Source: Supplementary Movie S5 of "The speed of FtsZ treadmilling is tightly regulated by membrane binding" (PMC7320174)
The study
The authors put purified E. coli FtsZ, fused to YFP and a membrane-targeting sequence (mts), on flat supported lipid bilayers. They vary membrane binding, GTPase activity and the C-terminal linker to test what each does to FtsZ assembly and dynamics. No cells are present.

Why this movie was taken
It belongs to the test of a second kind of membrane tether, imitating the native anchor ZipA. The chimera (described in the text as carrying the FtsA mts) has an added C-terminal His6 tag, which binds NTA lipids with high affinity. The bilayer is E. coli polar lipid extract with 1% DGS-NTA; 4 mM GTP and 5 mM Mg2+ are present. Imaging is TIRF; grey level is YFP fluorescence, so brighter means more FtsZ at the membrane. Single panel, 21 frames. Protein was tried at 0.5, 0.2 and 0.1 µM; which one is shown is not stated. Frames in the study were taken every 3 or 10 s; which applies here is not stated. No clock or scale bar.

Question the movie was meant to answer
What structures does the tightly tethered FtsZ form on the membrane, and do they move or change over time?

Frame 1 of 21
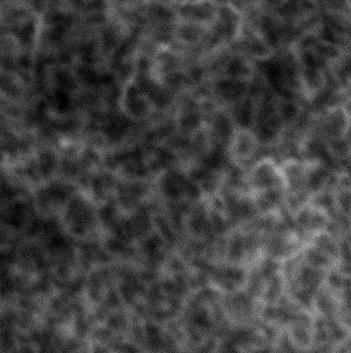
FtsZ has already polymerised on the bilayer into a loose mesh of curved filaments, so the movie opens on an assembled state. Several strands bend into arcs and partial or nearly closed loops around FtsZ-poor gaps. The brightest arches probably hold several protofilaments side by side, since a single one, a few nanometres wide, is far below optical resolution. Coverage is uneven: some areas carry a dense, merged network, others sparse strands over a dim background, which could reflect uneven protein binding or uneven illumination.

FtsZ is a tubulin-like GTPase. GTP-bound subunits join head to tail into polar protofilaments, and hydrolysis weakens their contacts so that subunits leave. Growth at one end with loss at the other gives treadmilling, known from other work in cells and on bilayers, where FtsZ-YFP-mts can form rotating rings. In E. coli, FtsA and ZipA tether FtsZ to the membrane. Here the amphipathic mts is joined by a His6 tag gripping NTA lipids, which should slow detachment from the membrane. The test is whether filaments held this way still turn over and move, or become static. The curved strands show that this tethering permits curved assembly; one frame cannot show treadmilling.

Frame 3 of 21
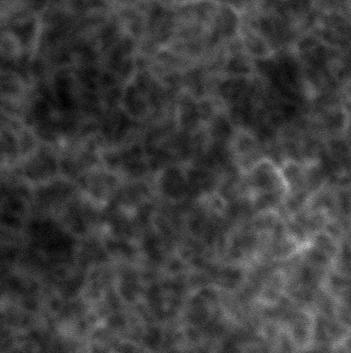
The tightly tethered FtsZ network is partly remodelling: finer strands fade while some thicker ones hold their place or gain material. The mesh loses about a fifth of its contrast in two frame steps, whereas mean fluorescence falls only about 6%, so most FtsZ probably stays at the membrane while its fine filaments become less distinct. The bright arch and its side branch keep nearly the same course, but the small loop beside them loses definition, and the FtsZ-poor area above the arch begins to widen. Below the arch, a long, even strand draws into a bright core as its two ends dim; its summed signal changes little, which suggests redistribution along it. Farther away, the curved side of a loop at the edge of a gap breaks in its middle, leaving an upper segment and a lower knot.

These changes take about 6 or 20 s, so the added His6 grip has not frozen the whole network. Uniform bleaching could not make one part brighten as its neighbours dim. GTP hydrolysis and subunit loss probably break thin strands, but detachment or sliding of whole filaments could look similar. The arch may persist because bundled protofilaments support one another. No steady travel or ring rotation is visible yet, so treadmilling remains unproven.

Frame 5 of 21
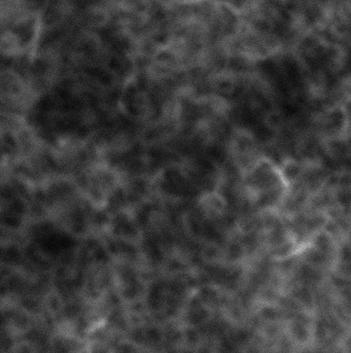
The tightly tethered FtsZ network now gains material in some strands while losing it in others. Below the arch, the bright core regains a gently curved tail leading away from it, so the bundle lengthens again, and a short bundle on the opposite side of the field becomes brighter and takes on a bent, hook-like shape. Meanwhile, two diffuse FtsZ patches between them fade, and the outer part of the arch's side branch dims. The FtsZ-poor area above the arch keeps widening, by about a fifth, although some faint material remains along its edges.

Gain and loss side by side argue against simple bleaching or wholesale detachment. The bundles probably lengthen by adding subunits, or by neighbouring filaments sliding on the fluid bilayer and aligning; total fluorescence cannot separate these. The arch's main limb and a small ring nearby stay in place. The reshaping is therefore local, and no directed travel or clear rotation supports treadmilling yet.

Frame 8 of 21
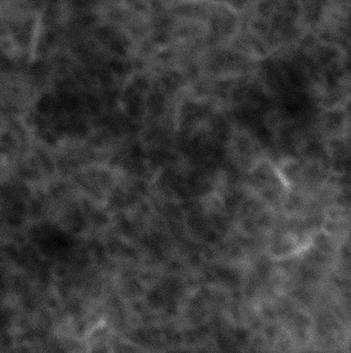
The FtsZ network is separating into long-lived bundles and an increasingly diffuse mesh. The arch's main limb, the curved bundle below it, the distant hook and a straight bundle far across the field hold their positions for another three frame steps (about 9 or 30 s). Around them the mesh loses about another 15% of its contrast, and the FtsZ-poor area above the arch widens further, yet mean fluorescence falls only about 3%. The arch loses the faint continuation beyond its lower end, and the small ring that had been stable opens into an ill-defined patch. In mid-field, a short strand that was already faintly present gains a bent cap and becomes a hook.

Thin strands probably lose subunits, break into short pieces or drift, which would leave FtsZ on the membrane but blur the pattern, whereas lateral contacts and many membrane anchors would hold bundles in place. Defocus would blunt the finest detail most, but coarser mesh spacing weakens at least as much, so focus alone is a poor explanation. The new cap could come from polymerisation or from existing filaments gathering there. No bundle travels and no ring rotates, so this is local reorganisation, with treadmilling still undemonstrated.

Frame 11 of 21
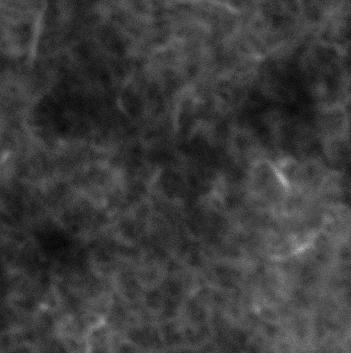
The tightly tethered FtsZ stays in the same divided state over these three frame steps: durable bundles keep their positions while the fine mesh between them goes on changing. The arch's main limb and both hooked strands hold their courses. The straight bundle far from the arch becomes longer at one end, while its other end stays put. In the curved bundle below the arch, the core brightens and the inner tip persists, but the neck between them thins. Compact FtsZ spots now join the pattern. One beside the distant hook appears within a single frame step and persists, so it was probably a preformed cluster landing or coming together quickly; another gathers more slowly at the bend of a strand on the rim of the FtsZ-poor area above the arch.

The straight bundle probably gains subunits or aligns nearby filaments. Growth at one end would fit polar assembly, but without matching loss at the other it is not treadmilling. The large FtsZ-poor areas stay put while the mesh around them changes, perhaps reflecting uneven bilayer or illumination rather than filament turnover. No bundle travels and no ring rotates.

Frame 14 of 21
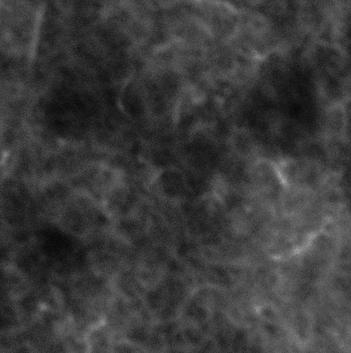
The tightly tethered FtsZ is still rebuilding its bundles in place. The curved bundle below the arch becomes longer as the arm leading outward from its core fills in, while the opposite tip stays put and a thin neck still separates that tip from the core. The core itself flickers, bright at first and dimmer at the end. Filaments sliding apart along the bundle, or subunits joining the arm, could both extend it. With one tip fixed, the bundle is not travelling as a unit. The straight bundle also lengthens further at the end that had been growing and is now about a quarter to a third longer than at the start.

The arch's main limb briefly gains a faint curved extension at its lower end, then loses it within a frame step or two, so even a durable bundle probably has labile, thinly bundled ends. Beside an FtsZ-poor gap, the two pieces left from the broken loop rejoin into one curved strand, and a lasting arc in the lower mesh stands out more clearly. The mid-field hook loses much of its bend, so it was less stable than I suggested. Curved assembly continues, but no ring visibly rotates.

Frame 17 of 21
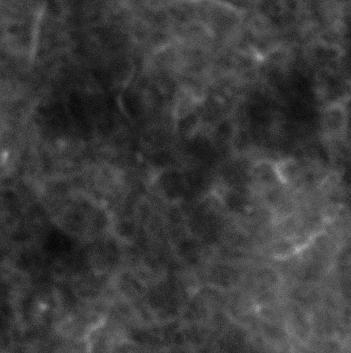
The tightly tethered FtsZ is mostly holding its bundles in place, with gain and loss continuing along and around them. The curved bundle below the arch first fills in to a smoother, continuous arc as its thin neck closes, then becomes patchy again as its inner tip dims, while its course barely shifts. Subunits or short filaments probably join and leave along a scaffold that stays anchored, although small focus changes could contribute to the flicker. The arch's main limb is less durable than it seemed: its lower end fades, so the limb shortens, even as the side branch at its upper end becomes clearer and gives a Y-shaped junction.

The strongest gain is at the bent strand on the rim of the FtsZ-poor area above the arch, where the compact spot brightens by about half and becomes one of the brightest structures in the field. Filaments meeting at the bend could collect FtsZ there, but an aggregate or bilayer defect would look the same. The rejoined strand beside the other gap holds a shallow S, whose opposite bends suggest that a bilayer-bound strand need not follow one fixed curvature. The arc in the lower mesh fades but can still be traced. The straight bundle and the distant hook keep their positions, and no steady travel or ring rotation appears.

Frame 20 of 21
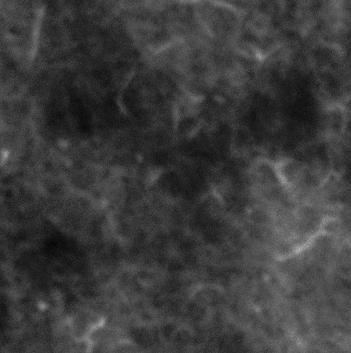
The tightly tethered FtsZ continues to remodel at the ends and junctions of bundles whose main courses stay fixed. The curved bundle below the arch fills in again to a continuous strand, and its outer end brightens into two short prongs along a line where a faint fork had lain before, while the opposite tip stays put. Side-by-side protofilaments could splay apart there, or FtsZ could be refilling two strands that already met. The distant hook also shows a clearer branch near its base. The arch keeps its Y-shaped junction; its main limb dims slightly along its middle but partly regains the lower end it had lost.

The arc in the lower mesh becomes crisp again on the course it held before, which suggests that FtsZ refilled a surviving strand. A short, nearly straight strand in the upper mesh, visible for several frames already, gains a second limb at one end. A new compact spot appears below the curved bundle's inner tip and persists for the next frames, with a small FtsZ-poor hole beside it. Slightly better focus could add to the crispness, but not a lasting new spot. No bundle travels or ring rotates.

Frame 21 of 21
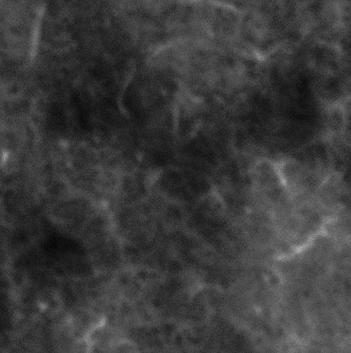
The tightly tethered FtsZ ends the movie in the divided state it reached earlier, with anchored bundles in a diffuse, labile mesh. Over this last frame step (3 or 10 s), the arch, the curved bundle below it, the straight bundle and the distant hook keep their courses. A small spot and a short strand near mid-field fade, the upper-mesh strand softens into a shallow curve, and the lower-mesh arc blurs except near one end. Fine contrast drops by about 6% across the whole field at the same time, so these changes are close to frame-to-frame flicker. The spot that appeared below the curved bundle is still there and now borders a small, partly closed loop; the loop's shape needs more frames.

Across the movie, the strong tether permits curved filaments, bundles and local remodelling, without visible directed travel or ring rotation. Subunit exchange probably continues inside the fixed bundles, but uniform labelling would hide it. Neither treadmilling within bundles nor the role of GTP hydrolysis can be settled here.

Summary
FtsZ, a tubulin-like GTPase, forms polar filaments held to the bilayer by its mts and a His6 grip on NTA lipids. Times are from the first frame, at 3 or 10 s per frame. The movie opens on a mesh of small loops and arcs. Its main change is that this mesh becomes diffuse: it loses about a quarter of its contrast by 12 or 40 s (frame 5) and over 40% by 60 or 200 s (frame 21), while mean fluorescence falls only about 9%. Most FtsZ therefore probably stays on the membrane. A few bundles stand out more as the mesh fades. Below the arch, an even strand drew into a bright core by frame 3, then extended again to a continuous arc with a forked end. The straight bundle lengthened by about 30%, mostly at one end between frames 8 and 15, while the arch was reduced mainly to its straight limb, which shortened at its lower end after frame 14. Compact spots appeared and stayed from frame 9.

Subunit exchange, filament sliding and lateral association probably all contribute. Local gains show that bleaching is not the whole explanation. Bundles may last because neighbouring filaments and many anchors hold them, but neither was measured. With FtsZ-YFP-mts at high surface density, other work attributes the change from rotating rings to arrested bundles to lateral contacts (PMC5979038).

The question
Partly answered. The tightly tethered FtsZ forms an uneven mesh of curved strands and loops (frame 1), from which longer, often straighter bundles become distinct (frames 5–21). The structures change but do not visibly travel: bundles gain or lose material at their ends along fixed courses. No one-handed rotation is detectable around ring-like sites, whereas the same comparison finds it in three of the paper's other movies (S2–S4); few closed rings are available here, so slow or partial rotation could be missed. Treadmilling inside stationary bundles remains possible because uniform YFP labelling would hide it. The unstated frame interval and missing scale prevent rates. The conditions of the other movies are not stated, so the difference cannot be assigned to the tether. Elsewhere, FtsZ held by His-tagged ZipA rotates on bilayers with 0.5% NTA lipids but forms large, straight, apparently static structures at 10% (PMC6016244), so anchor density may matter as much as grip.

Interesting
1. The loop mesh dissolves while FtsZ stays at the membrane (frames 1, 11, 21). Filaments could shorten into unresolved pieces, or pack too densely to resolve. The change is clear, its cause uncertain; defocus alone fits poorly because coarse spacing weakens at least as much as fine detail. Measure subunit residence times and filament lengths at several protein densities, with steady focus and low light.

2. The upper gap's loop breaks in the middle of one side by frame 3 and its other side fades gradually, but the two surviving pieces rejoin by about frame 13 as a shallow S that lasts to the end. Remnants could template regrowth, and the opposite bends suggest flexibility. I am moderately sure the site is the same, less sure the filament is. Two-colour pulse labelling could separate old from new subunits.

3. Compact FtsZ spots arise in two ways. One beside the distant hook appears within one frame step (frame 9) and stays; another, at a strand's kink above the arch, brightens gradually from frame 8 to 17. The first could be a landed aggregate, the second a filament junction; bilayer defects are possible for both. Their timing and persistence are clear, their identity unknown. Label the lipid, bleach single spots to measure exchange, and wash with imidazole to test dependence on NTA.

